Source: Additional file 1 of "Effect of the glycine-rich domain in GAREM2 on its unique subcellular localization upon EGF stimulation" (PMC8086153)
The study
GAREM1 and GAREM2 are two subtypes of an adaptor protein that acts downstream of growth factor receptors such as the EGF receptor. The authors compare where each subtype sits in cultured cells before and after growth factor stimulation.

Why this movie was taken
It is the GAREM1 half of a pair of time-lapse recordings, one per subtype. Live COS-7 cells (monkey kidney line) were transfected with GAREM1 fused to GFP at its amino end (green) and treated with EGF; the methods give serum starvation for 16 h and 100 ng/ml EGF. Single panel, 512 by 512 pixels, Olympus FV10i-LIV microscope. The paper states one image every 30 s for 15 min, but the file has 50 frames, so the exact time span is unsure. It is also unsure whether the first frame is before or just after EGF addition. A faint red signal is present; the paper does not say what it is. No clock or scale bar is printed in the frames.

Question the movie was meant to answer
Where is GFP-GAREM1 in the cell, and does its distribution change over time with EGF?

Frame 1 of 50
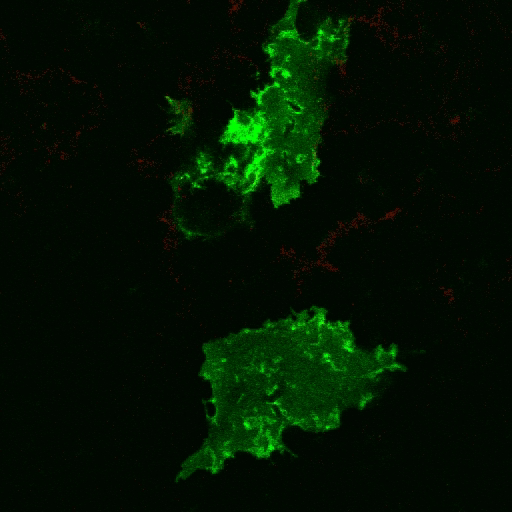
COS-7 cells carry EGF receptors in their plasma membrane. When EGF binds, the receptors pair and phosphorylate tyrosines on each other and on nearby proteins. GAREM1 is an adaptor with no enzyme activity; in other work, a proline-rich stretch binds Grb2's SH3 domain and its phosphorylated tyrosines bind the phosphatase SHP2, which influences Erk (PMC6852768). Where it sits therefore affects which partners it can reach. The movie asks whether EGF moves GFP-GAREM1 in serum-starved cells, where receptor signalling should start low.

GFP-GAREM1 is already concentrated at the cell periphery and in surface folds. In the well-spread cell it fills the flat body as a haze, is about 1.4 times brighter just inside the scalloped margin, and marks short streaks and patches, probably ruffles or folds. A broad, smooth oval without streaks, slightly brighter than most of the body beside it, may be the nuclear region. The upper group has denser, ragged patches beside a rounded, dark area edged by a thin rim of GFP-GAREM1, which could be a cell or a large bleb.

Folded membrane and thicker cytoplasm also brighten a signal, so enrichment there is not proof of recruitment. A faint second, unidentified signal already lines what look like borders of neighbouring cells that lack GFP. If it is labelled EGF, which is a guess, ligand is already bound, so this cannot be called a resting state.

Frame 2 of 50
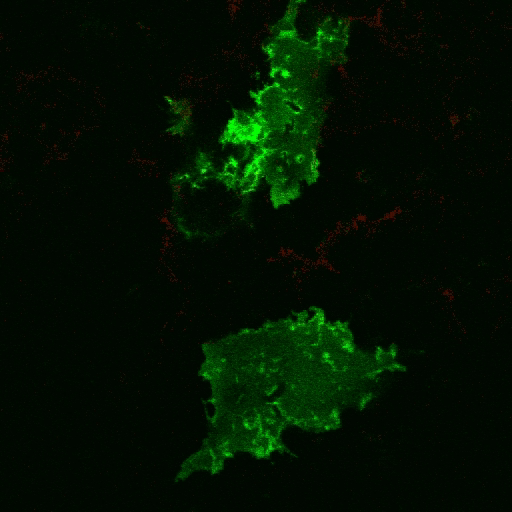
GFP-GAREM1 keeps essentially the same distribution over this interval, probably some tens of seconds. The well-spread cell holds its outline, and its marginal scallops and inner streaks return in nearly the same places, so these are structures that outlast a single frame. Individual GAREM1 molecules could still be exchanging between membrane and cytoplasm, since a steady pattern does not show whether they are fixed there.

Both cells dim together, by about 12 to 14 percent, and the dense patch and thin rim of the upper group simply share in this. A loss of the same size in two separate cells, with no matching gain anywhere, points to focus or illumination rather than to GAREM1 leaving the membrane.

In other cells, EGF receptors are phosphorylated within seconds to a few minutes, so the lack of redistribution here cannot show whether signalling has begun.

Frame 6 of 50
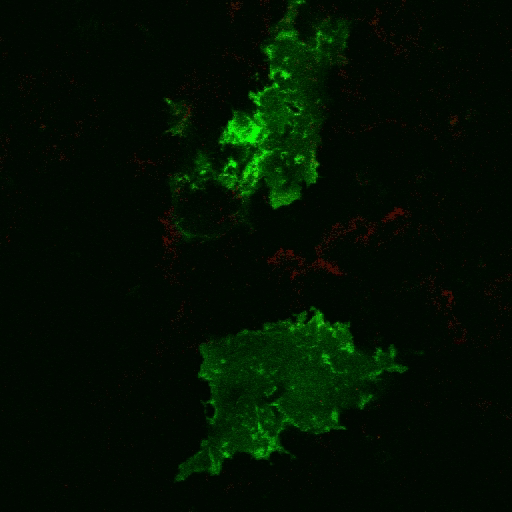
The cells are reshaping small membrane folds while GFP-GAREM1 keeps its overall pattern, probably over one to two minutes. In the well-spread cell, the patches and loops near the lower margin have become thinner, more linear streaks, and short segments inside the upper margin have shifted, yet the outline barely moves. This looks like local remodelling of ruffles or folds, probably driven by actin turnover, with GAREM1 carried on the membrane or rebinding as the folds change. Serum-starved cells can also ruffle slowly, so this need not be a response to EGF.

The haze in the outer body keeps fading, while the smooth oval that may be the nuclear region holds its level and now stands out as slightly brighter. The upper cell dims as well, and its small ring survives but looks blurred. Nothing gains what the outer body loses, so a change of focus is the simplest reading, although a small exit of GAREM1 from the thin sheet would look similar.

Meanwhile the second signal grows stronger along the borders of the neighbouring cells. If it is labelled EGF, ligand is still binding.

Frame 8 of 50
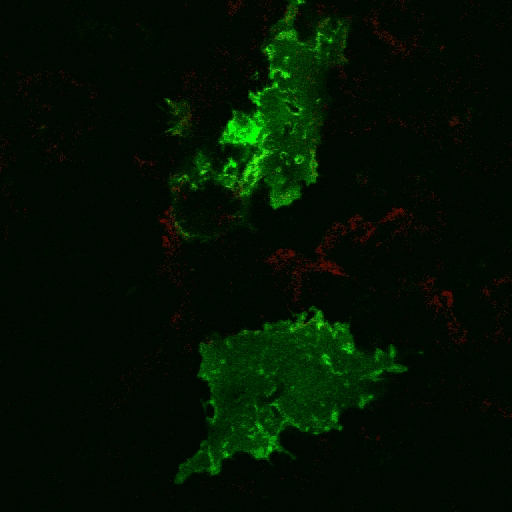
The upper cell holds a small set of rings, and GFP-GAREM1 outlines them clearly again. The largest, near the cell's lower end, has a dark centre and was already hollow at the start, so it has come back into view rather than formed; a small open arc and a dot beside it are likewise older. Rings with dark centres suggest GAREM1 on membrane wrapped around fluid, perhaps circular ruffles or macropinosomes, which are large vesicles pinched off from ruffles. EGF promotes both in many cells, but they also form without it, and no ring can be seen pinching off here.

The haze of both cells recovers between these two frames, and the upper lobe's outline turns crisp. The earlier dimming was therefore more likely focus or flicker than bleaching or loss of GAREM1.

The well-spread cell keeps its margin, and its inner streaks change only slightly. GAREM1 still shows no net shift between body and periphery.

The second signal continues to spread along the neighbouring cells' borders, and a thin line of it now follows the well-spread cell's upper margin, either on that cell or on a neighbour overlapping it.

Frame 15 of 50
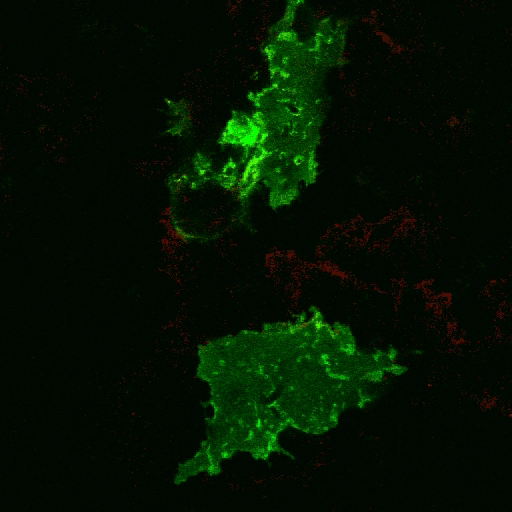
The well-spread cell keeps remodelling its surface membrane, and GFP-GAREM1 follows the new shapes. Near the upper right margin, the thin tail of a short patch lengthens around frames 8 to 10 and then thickens into a persistent hooked streak, so this is more than flicker. It is probably a growing ruffle or fold, built by actin assembly. Near the lower margin, the mesh of loops breaks into separate short streaks and dots, while a small corner of the neighbouring edge rounds off, suggesting local retraction.

More small GAREM1 spots now dot the cell body. They could be fold tips, membrane clusters or endosomes carrying internalised receptor. Without a receptor or endosome marker, and with no spot clearly seen leaving the margin, I cannot choose.

The outer body haze also begins to recover while the oval over the possible nucleus fades slightly. In the upper cell the clearest ring stays in place, and a small dark slit above it has widened.

The second signal keeps building along the neighbouring cells' borders and spreads from lines into broader bands. If it is labelled EGF, receptors there are still gathering ligand, while GAREM1's peripheral pool makes no wholesale move inward.

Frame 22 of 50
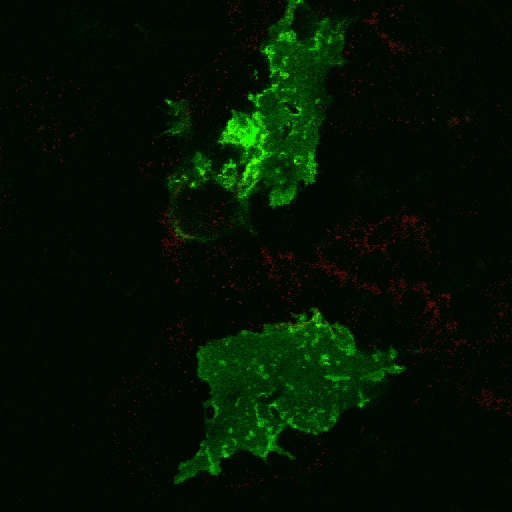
The well-spread cell breaks longer membrane folds into compact pieces, while GFP-GAREM1 stays with them. The hooked streak near the upper right margin loses its connecting bend over several frames, leaving a small rounded patch and a straight bar that persists. Toward the lower margin, rounder spots replace many short streaks, and a few look faintly hollow. This could be ruffles collapsing into vesicles, perhaps macropinosomes or endosomes, but folds seen end-on would look similar. No spot can be followed inward from the margin.

At the left margin, the gap that has been there from the start stays enclosed: its outer strand, very thin a few frames ago, fills in again. The long-standing slit in the upper cell widens further, perhaps where the lower membrane lifts away. That cell's lower lobe begins to draw back.

GAREM1 is shifting modestly between regions. The outer body haze of the well-spread cell keeps rising while the oval does not, so the oval is now clearly darker than its surroundings. Recruitment to the thin sheet, flattening of the cell, or a lower focal plane would all do this.

The second signal peaks near frame 17, then loses its sharp border lines and breaks into scattered points.

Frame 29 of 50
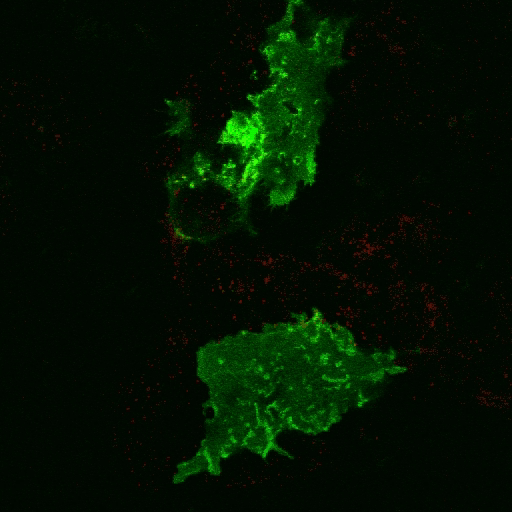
Both cells keep refolding their surface membrane, and GFP-GAREM1 stays with it. In the well-spread cell, the straight bar that outlasted the earlier hook bends into a shallow arc, and the lower right lobe loses its smooth rim and becomes more scalloped. Streaks near the lower margin join into a small angular loop. The cell is therefore still building and rearranging folds, probably through actin turnover, so the breakup into compact pieces was not a one-way change. Patches and streaks now cover about 12 percent of its interior, up from about 7 percent near the start.

The outer body haze has risen again and the oval over the possible nucleus has not, so GAREM1 is now weighted toward the outer sheet. The change is slow and smooth, but cell flattening or focal drift remains possible.

In the upper cell, the larger ring holds its place and the slit widens a little more. The lower lobe continues to draw back, leaving thin spikes that are probably retraction fibres. Beside the rounded dark area, a hollow patch becomes more ragged and filled, perhaps a fold collapsing.

The second signal's border lines are mostly gone, replaced by discrete puncta inside the neighbouring cells, as expected if it is ligand entering endosomes.

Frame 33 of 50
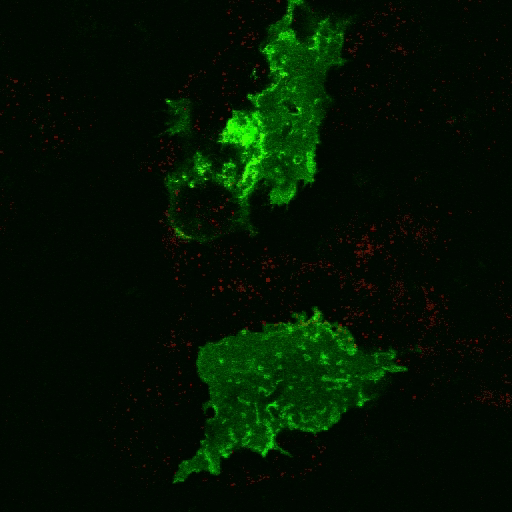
GFP-GAREM1 stays on the surface membrane while the cells make small adjustments to their folds. In the well-spread cell, the shallow arc toward the right side flattens back into a nearly straight bar. A fold that bends and straightens in place is probably anchored, with actin reshaping it, rather than a vesicle travelling inward. The small angular loop near the lower margin loses its open centre.

At the left margin, the outer strand closing the dark gap gives way around frames 31 to 33, and the gap opens to the outside. That favours a bay between small protrusions over a fluid-filled vacuole.

In the upper cell, the larger ring still does not move or shrink. Macropinosomes in many cells migrate inward and contract as they mature (PMC4179697), so its persistence weakens that reading in favour of a stable fold, without excluding a stalled vesicle. The dark slit keeps its size.

Margin and outer haze brighten slightly together, and the oval stays low, so the weighting toward the outer sheet persists without a gain at the margin over the body.

In the neighbouring cells more of the second signal now sits in bright puncta, and a few lie within the rounded dark area, which makes it more likely a cell than a fluid bleb, unless a neighbour overlaps it.

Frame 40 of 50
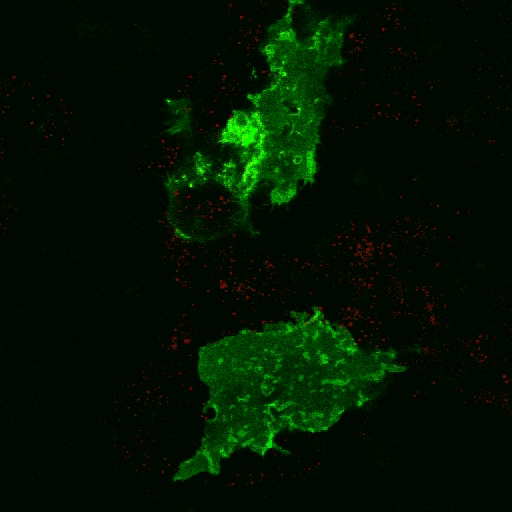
The well-spread cell keeps swapping one membrane fold for another, and GFP-GAREM1 marks both the folds that vanish and those that form. A thin upright streak near the lower margin fades over several frames, while a branch beside it lengthens into a bar. Farther inside, separate short streaks close into a small loop around frames 38 to 40. Actin turnover probably drives this, and the loop could be a circular ruffle or a forming vesicle, but it arises in place and nothing is seen moving in from the margin. The bar toward the right side thickens and curves slightly without travelling, as expected of an anchored fold. The marginal gap stays open to the outside.

In the upper cell, the ring, the dark slit and a fainter gap below it all stay in place, and the hollow near the upper edge of the dense patch also persists. The lower lobe has drawn back further between its thin spikes.

The outer haze and margin hold their levels, and the oval remains darker than the body around it, so the earlier shift has levelled off.

Puncta of the second signal grow brighter in neighbouring cells and in the rounded dark area, but stay few over the well-spread cell. GAREM1 does not gather into matching spots.

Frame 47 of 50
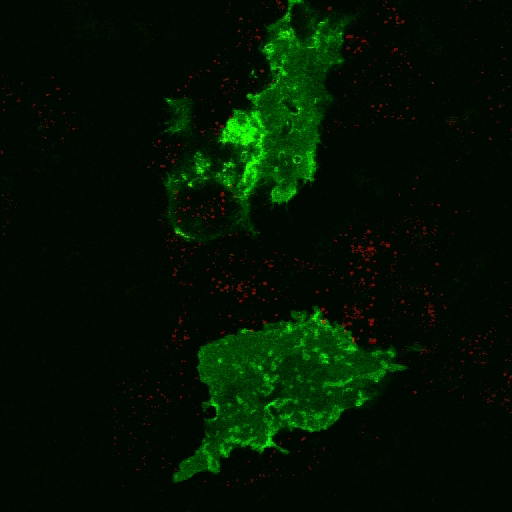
The well-spread cell turns one of its anchored membrane folds toward the margin, and GFP-GAREM1 moves with it. The bar toward the right side keeps its place and nearly its length, but over several frames its outer end tilts up until it almost meets a second streak, which has itself narrowed to a thin line running in from the margin. Probably actin reshapes two neighbouring ridges that are about to join. The small loop farther inside loses its open centre and becomes a cluster of spots without moving. This favours a collapsing fold over a vesicle carried inward, though a vesicle shrinking in place would look similar. The oval over the possible nucleus stays darker than the body around it but does not darken further.

In the upper cell, the long-lived ring and dark slit persist, and the hollow in the dense patch is still there.

GAREM1 stays enriched at margins and folds, so the changes in this interval track local membrane shape rather than a cell-wide shift.

About half of the second signal outside the GFP cells now sits in puncta. If these are EGF-bearing endosomes, ligand has entered the neighbouring cells while GAREM1 in the transfected cells remains at the surface.

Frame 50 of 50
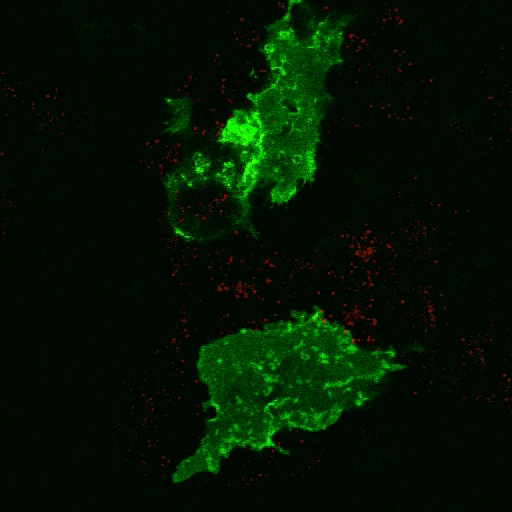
GFP-GAREM1 ends the recording on the margins and surface folds, where it began, while the cells go on remodelling that membrane. In the well-spread cell, the tilted bar and the streak running in from the margin now almost touch, and have stayed so for three frames, so this is not flicker. The gap at the left edge remains an open bay. The oval over the possible nucleus is still darker than the outer body, although the difference has eased slightly.

In the upper group, the long-lived ring and slit stay put. The lower lobe is smaller by about a quarter than at the start, with thin spikes left at its edge, so part of this cell has retracted. Clumps beside the rounded dark area look a little more open in the last frame, too briefly to call a change.

Across the movie, GAREM1 shows no sustained inward transport and no gathering into puncta like those of the second signal. It did become weighted toward the outer sheet of both cells relative to their centres, which could be modest recruitment, cell flattening or focal drift. EGF could also change its phosphorylation or partners in place, and without a certain pre-EGF frame, an earlier shift cannot be excluded.

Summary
EGF receptors signal from the plasma membrane, and in other work GAREM1 binds Grb2 through a proline-rich stretch and SHP2 through phosphotyrosines, influencing Erk (PMC6852768). Throughout this recording (15 min as stated, about 24.5 min if 50 frames are 30 s apart), GFP-GAREM1 marks cell margins and membrane folds over a haze. Frames 1–8 show small reshaping of folds and a dimming that reverses. The well-spread cell then gains spots and streaks, from about 7 percent of its interior near frame 8 to 12 percent by frame 29, then a plateau. A hooked streak becomes a bar by frame 22, which tilts to almost meet a marginal streak by frames 48–50, probably through actin. The left marginal gap is enclosed at first and opens for good around frames 31–33. The upper cell's lower lobe retracts by about a quarter, leaving thin spikes. Its ring and dark slit last all movie, and the slit widens until about frame 29.

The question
The movie answers partly. GFP-GAREM1 sits at the periphery, on surface folds and more weakly through the cell body, and this basic pattern is the same in frames 1, 22 and 50. It does not gather into large numbers of puncta around the nucleus, as GFP-GAREM2 does in the companion movie, and no sustained inward transport is visible.

The distribution does shift modestly. From frames 6–11 to 30–40 the outer body of the well-spread cell brightens by roughly a third or more, while a central oval, perhaps the nuclear region, stays level or fades slightly; the upper cell's centre and edge differ in the same way. This could be recruitment, cell flattening or focal drift. Whether EGF causes it is unsettled: there is no unstimulated control or membrane marker, and only two or so expressing cells in one focal plane.

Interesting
1. The second signal lines neighbouring cells' borders in frame 1, increases until about frame 17, then turns into puncta; the share in puncta rises from about a fifth to a half. The companion movie shows a similar change from borders to puncta, plus a background haze that falls. Labelled EGF, bound and then internalised, fits well; in HeLa cells fluorescent EGF reaches EEA1-positive endosomes within 10 min (PMC3858329). If so, EGF was present in frame 1 and still binding afterwards. Confident of the pattern, fairly of the identity. Test: image labelled EGF with EEA1, with and without unlabelled competitor.

2. At the end these puncta are over ten times sparser over the well-spread GAREM1 cell than over its neighbours. High GAREM1 might reduce ligand binding or uptake, but bleed-through, display merging or a different height of the endosomes could contribute. Low confidence in the cause. Test: separate channels, z-stacks, and EGF uptake against GFP level.

3. GAREM1 becomes weighted toward the outer sheet relative to the centre in both cells. The change is measurable; its cause is not known. Test: a membrane marker and a cytosolic fluorophore in the same cell, with focus lock and frames before EGF.

